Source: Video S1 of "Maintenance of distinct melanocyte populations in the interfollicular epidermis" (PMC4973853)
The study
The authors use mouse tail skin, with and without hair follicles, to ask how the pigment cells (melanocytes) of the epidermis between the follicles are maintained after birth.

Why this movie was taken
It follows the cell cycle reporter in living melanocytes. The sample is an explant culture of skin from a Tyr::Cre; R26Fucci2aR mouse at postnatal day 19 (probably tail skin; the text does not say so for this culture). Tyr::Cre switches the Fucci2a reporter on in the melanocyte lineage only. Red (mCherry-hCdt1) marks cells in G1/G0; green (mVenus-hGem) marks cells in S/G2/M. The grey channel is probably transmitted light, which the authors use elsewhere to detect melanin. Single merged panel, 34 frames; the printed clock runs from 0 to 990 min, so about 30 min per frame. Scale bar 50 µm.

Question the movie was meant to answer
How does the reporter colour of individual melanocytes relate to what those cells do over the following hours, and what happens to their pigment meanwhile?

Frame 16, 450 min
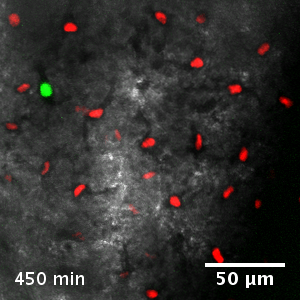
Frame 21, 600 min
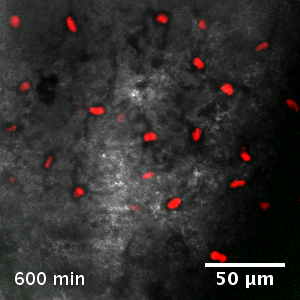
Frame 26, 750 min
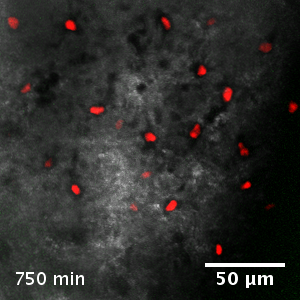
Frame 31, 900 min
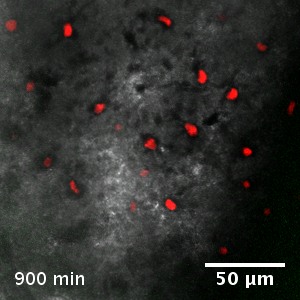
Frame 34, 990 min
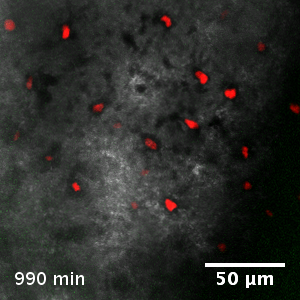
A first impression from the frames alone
A pigmented, dendritic melanocyte withdraws its processes, probably divides and keeps its pigment. The frames show a dark cell with processes at both ends, then hGem spill at 480 min, a process-free dark ball at 510 min, a lobed body from 570 min, and two masses about 13 µm apart with short extensions by 900 min. Mitotic rounding and hGem destruction at anaphase are established. I infer that differentiated pigment cells can divide without first losing melanin and may share it between daughters. That would let local division of mature cells help maintain the epidermal population. One respreading cell could mimic the two masses.

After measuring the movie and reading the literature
Dark skin pigment cell probably divides while pigmented
In one mouse skin explant, both of the two cells carrying the dividing-cell marker lost it and left dark, pigmented masses behind; the better-seen one first pulled in its arms and rounded up, and the authors already report both as divisions without loss of pigment.

Two tests that would settle this cannot be run here: there is no chromatin or membrane label to count nuclei, and the grey signal is uncalibrated. Within those limits the observation holds, with one weakness. In the upper cell the two dark masses do not prove two cells. At the lowest threshold they are joined in 15 of 16 frames from 540 min, and two dark caps already flank the nucleus at 480 min, before rounding. No frame shows two pale nuclei.

What is seen is still a strong mitotic sequence. A branched dark cell carrying the green reporter measures 21.5 by 8.8 µm at 480 min and 13.5 by 11.6 µm, without branches, at 510 min. Darkness over its nucleus rises from 0.77 to 2.08 in that interval. The green signal spreads as its total falls, then disappears by 540 min. Loss of hGem late in mitosis is established; nuclear envelope breakdown is my inference. None of 13 tracked red cells reached such darkness (peak 3.36 against at most 1.80). Dark masses without green do appear elsewhere, up to about 1.9, so darkness alone is not specific. Drift is negligible and no frame is repeated.

The second green cell loses its reporter between 270 and 330 min, and its dark regions move from 9.0 to 16.1 µm apart by 450 min. This is fainter, it had two components before green was lost, and a third dark spot later confuses it. So 2 of 2 green cells lose the marker and leave dark material, but only 1 of 2 shows clear withdrawal and rounding. There is no other movie.

I judge passage through mitosis about 95% likely and two daughters from the upper cell about 85%. Failed cleavage with respreading is about 10%. Pigment remains visible, but apparent darkness doubles on rounding and falls again, so neither the amount nor equal sharing is shown. Contribution to the epidermal population is untested.

The paper reports this event. Figure 3C circles this very cell at 480-540 min and places two arrows on it at 570 min; the text says proliferating melanocytes 'contained pigment throughout the process of cell division'. Figures 1 and 2 concern other experiments. Only the withdrawal and rounding go unmentioned, and rounding in mitosis is ordinary.

Neither cell's dark masses regain a red nucleus, but red is clipped to zero in the display and two cells cannot decide. The finding is real and already published, so interest is low.

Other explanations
1) One cell rounds, leaves mitosis without splitting and respreads (slippage or failed cleavage), giving dark caps around one pale nucleus. For: two caps are already there before rounding, masses joined in 15 of 16 frames at 0.35, no paired nuclei. Against: pieces at 900 min of near equal area; lower cell's regions move from 9 to 16 µm apart. About 0.1 for the upper cell.
2) Death or extrusion. For: compaction, green lost, no red afterwards, explant. Against: the body respreads and persists for 450 min without fragmenting. About 0.04.
3) Imaging artefact or an overlying dark body. For: other dark masses without green appear. Against: no drift, and the ball forms in place from the green cell. About 0.01; focus or thickness can still explain much of the darkness change.

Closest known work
PMC4973853 (opened): same cell, same event, same conclusion; what is left is only a description of withdrawal, rounding and respreading in 1 cell. It cites Taylor 2011 (zebrafish, direct view) and Nordlund 1986 and Sato and Kawada 1972 (thymidine uptake by L-DOPA-positive mouse cells); these I did not open, and checks did not find Taylor. PMC9382897 (passages opened): tail melanocyte distribution, no such division in what I read. PMC10132989 (passages opened): hair follicle melanocyte stem cells that differentiate and return to the stem state; other cells, other question.

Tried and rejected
My earlier claim that red cells stayed single was untested and is withdrawn: of 24 red tracks only 15 run through all 34 frames, so red cells were not all followed. I also withdraw 'two lobes' as proof of division, since caps precede rounding. Integrated darkness as melanin content rejected: 10 µm disk value 293 at 450, 551 at 540, 314 at 990 min, as thickness and focus would give. Counting pale nuclei failed. First peak script crashed. Missing red as a finding rejected (clipped display). Searches for Taylor 2011 and the Fucci2a paper came back empty.

